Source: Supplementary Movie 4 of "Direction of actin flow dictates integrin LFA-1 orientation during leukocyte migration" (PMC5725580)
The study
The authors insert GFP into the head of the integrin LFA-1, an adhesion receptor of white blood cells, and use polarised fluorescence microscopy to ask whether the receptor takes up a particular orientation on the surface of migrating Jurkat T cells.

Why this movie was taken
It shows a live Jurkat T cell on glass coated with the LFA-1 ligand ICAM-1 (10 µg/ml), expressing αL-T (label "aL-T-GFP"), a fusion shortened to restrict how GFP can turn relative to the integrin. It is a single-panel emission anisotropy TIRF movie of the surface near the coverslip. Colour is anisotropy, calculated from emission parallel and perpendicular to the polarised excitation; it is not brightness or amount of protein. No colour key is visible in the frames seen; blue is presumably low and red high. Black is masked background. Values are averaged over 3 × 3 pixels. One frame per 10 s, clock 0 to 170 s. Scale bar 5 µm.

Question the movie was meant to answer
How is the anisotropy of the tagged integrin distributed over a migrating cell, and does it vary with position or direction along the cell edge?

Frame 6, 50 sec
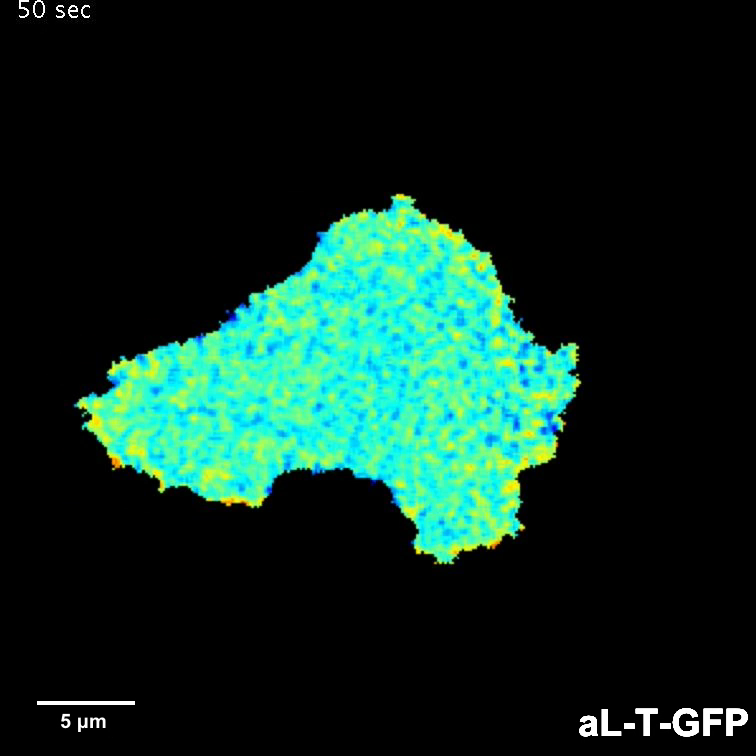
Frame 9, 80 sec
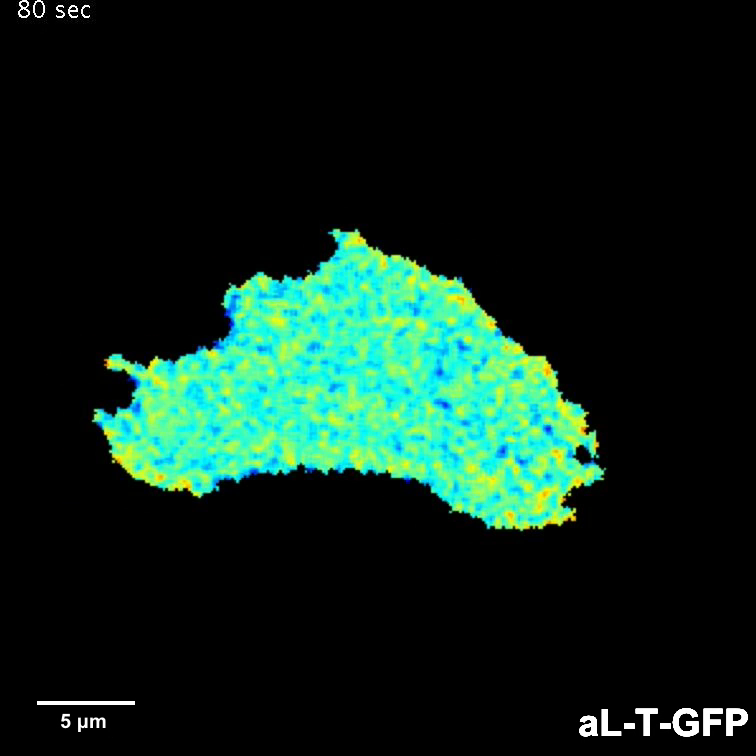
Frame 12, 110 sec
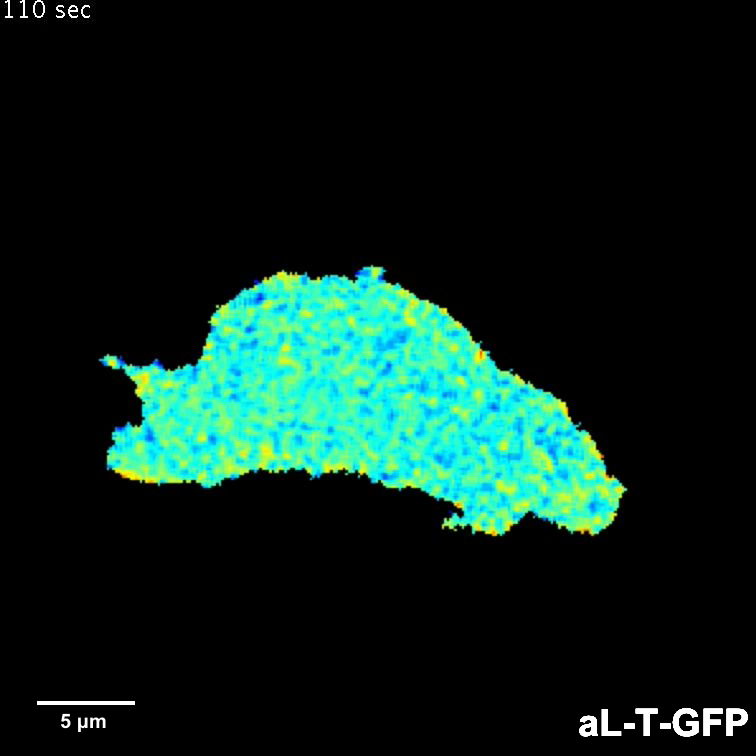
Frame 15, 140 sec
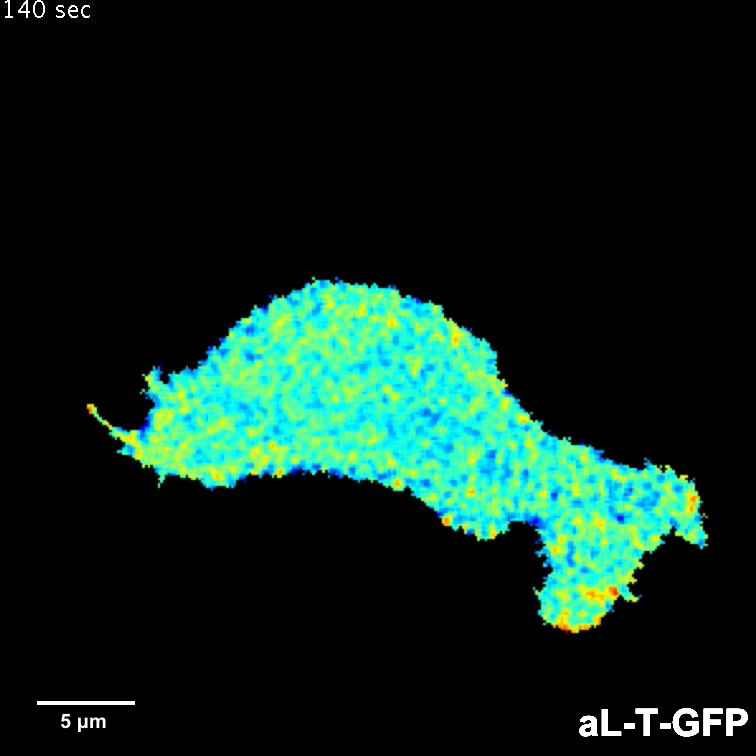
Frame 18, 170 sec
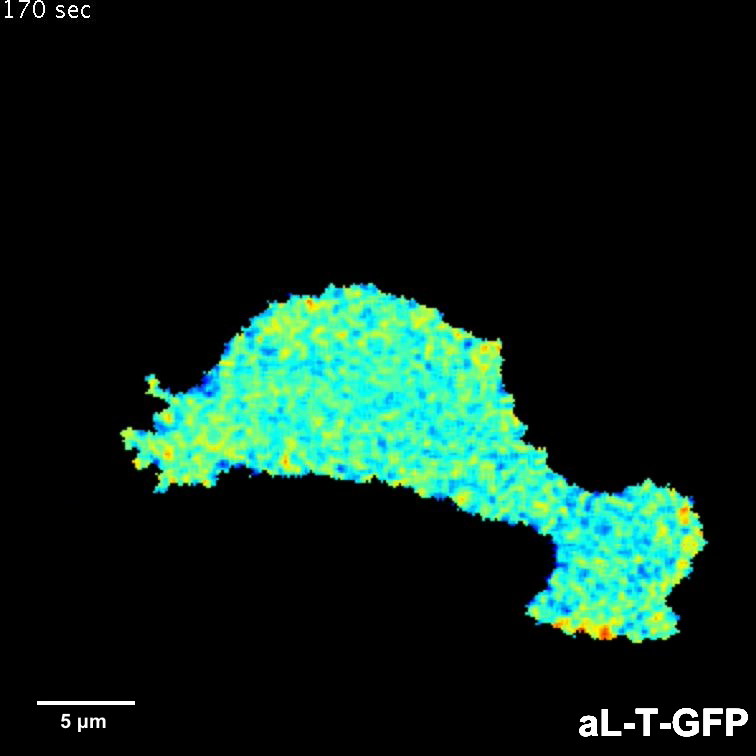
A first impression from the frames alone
High LFA-1 anisotropy persists at the pad rim after its outward advance has nearly stopped. Seen: the side lobe's end carries the strongest high-anisotropy stretch at 140 s and keeps a high rim to 170 s. Its outer end gains almost nothing after 140 s, and the forward rim is also patchily high at 160-170 s. The body's underside edge faces almost the same way but has no comparable band. Established: actin can keep flowing rearward when edge advance stalls, and bound integrin can couple to that flow. Inference: αL-T may report continuing actin-to-ligand engagement (a working clutch) rather than membrane advance, so receptor order would outlast protrusion and decay slowly. Weak edge signal, less energy transfer in a sparsely populated rim, or residual misalignment of the two emission images could also contribute.

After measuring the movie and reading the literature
One stalled T-cell lobe keeps raised rim anisotropy
One new lobe of one crawling T cell keeps a rim of raised integrin-GFP anisotropy for about 20 seconds after it stops advancing, but 21 other comparisons of stalled edges show no effect of that size, and what causes this one rim cannot be told from the movie.

The first reader saw that a new pad keeps a high-anisotropy rim after its advance has nearly stopped, and proposed that LFA-1 order outlasts protrusion through continuing coupling to flowing actin.

The tests that would settle this, actin flow, intensity and rotated polarisation in the same cell, cannot be run here. What can be measured supports the rim but not the rule.

The rim is real at one pad in one cell. The down-facing lobe end stands 0.106, 0.154, 0.107 and 0.088 of the colour scale above the interior at 140-170 s; the body underside facing the same way stays at 0.004-0.041. The lobe end still advanced about 1 µm up to 150 s, so only two frames are stalled, and values are then falling.

Persistence does not generalise at this size. In 21 stretches that advanced and then stopped, the difference from still edges facing the same way is 0.007±0.010, 13 positive; cytoplasmic GFP gives 0.003±0.007 over 20. This excludes a general effect as large as the lobe's, but not a small one, since advancing edges exceed still ones by only about 0.018. Rims are also raised on retracting edges and, in 18 of 18 frames, at the tail, so a raised rim need not report advance or its memory.

Direction also speaks against the reader's mechanism, but weakly. With the paper's dipole angle and a vertical excitation axis, a down-facing rim should be low. However, my fit of advancing edges does not recover the paper's rule in this movie, so I lean little on it.

Instrumental bias is present but not sufficient. Both movies have rims higher on one side than the opposite side, which a dipole cannot produce and camera misregistration can. A simulated small shift gives the pad's right-high, left-low pattern. But fitted on the body alone, this bias predicts only 0.016-0.049 at the lobe end and misses the low left edge, and the band is deeper than the simulation. Misregistration that varies over the field, or weak signal in a thin pad, stays possible. GFP rims never exceed 0.085, though that is a different cell.

The nearest paper is the source itself. It ties leading-edge orientation to actin flow and shows losses with Mn2+, anti-CD43 and talin head, but no panel I viewed follows a stalled edge. What is left as new is one pad, two stalled frames, cause untested.

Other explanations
1. Imaging bias at a thin, possibly dim edge (registration varying over the field, low signal, thresholding), about 35%. For: one-sided rims in both movies (first harmonic αL-T 0.017, GFP 0.022), and still present in αL-T without the pad (0.015 toward -39°); a simulated 0.1-0.15 µm shift gives right-high and left-low pad rims; scatter widens at low intensity. Against: a uniform shift is excluded as the main cause (body predicts little of the pad, and predicts the left edge near +0.01 where -0.05 to -0.07 is seen); the band is deeper than simulated; the αL-T direction varies between frames.
2. Order held by continuing actin flow after stall, the reader's clutch idea, about 10%. For: flow on ICAM-1 and cytochalasin sensitivity in the paper. Against: 21 stalled-after-advance stretches minus same-facing still edges 0.007±0.010, 13 of 21 positive (GFP 0.003±0.007, 11 of 20); still edges that had advanced 0.038±0.006, still-still 0.030±0.005, still after retraction 0.047±0.011. LIMIT: this excludes a general lobe-sized effect (about 0.09) but not one as small as the advancing-still gap (about 0.018); stretches share one cell. Direction: under the paper's θd near 98° with vertical excitation, a down-facing edge should be low, yet this one is high. LIMIT: my advancing-edge fit does not recover that rule at all (-0.009±0.008 against +0.046 expected), so the direction argument is weak.
3. Less energy transfer in a sparse rim, or tilt of thin membrane, about 5%. The paper finds no intensity dependence over whole cells; not tested at this rim.

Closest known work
PMC5725580 (source, opened): nearest; same construct and probably same cell, leading-edge orientation tied to actin flow. Left as new: only that one lobe's rim stays raised for two stalled frames. PMC10355215 (opened by keyword passages): integrin and actin orientational order in focal adhesions; no stalled T-cell rims in the passages read; it cites a related 2017 PNAS integrin-alignment paper that I did not open. PMC2535565 (opened by keyword passages): actin flow and adhesions through protrusion and retraction; new adhesions form in both phases; no integrin orientation in the passages read. PMC5778112 (abstract opening only): integrin engagement slows actin flow in T-cell synapses.

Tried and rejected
Saturation: under 0.15% of pixels above 0.9. Whole-cell jump at frame 15: none (0.407-0.438). Delay between channels: unlikely, two cameras, and the rim remains when still. Uniform misregistration as main cause: my first report leaned on it, because the one-sided pattern is largest in frames 15-18, but that fit included the pad; the body-only refit rejects it. Memory of lobe size as a general rule: rejected; small memory: not excluded. Need for advance: rejected, the tail is raised (+0.02 to +0.10) in 18 of 18 frames while mostly still or retracting. Limits: approximate colour inversion (median residual 9-11 RGB units), assumed intensity profile in the simulation, 10 s sampling, my edge segmentation differs from the authors'.

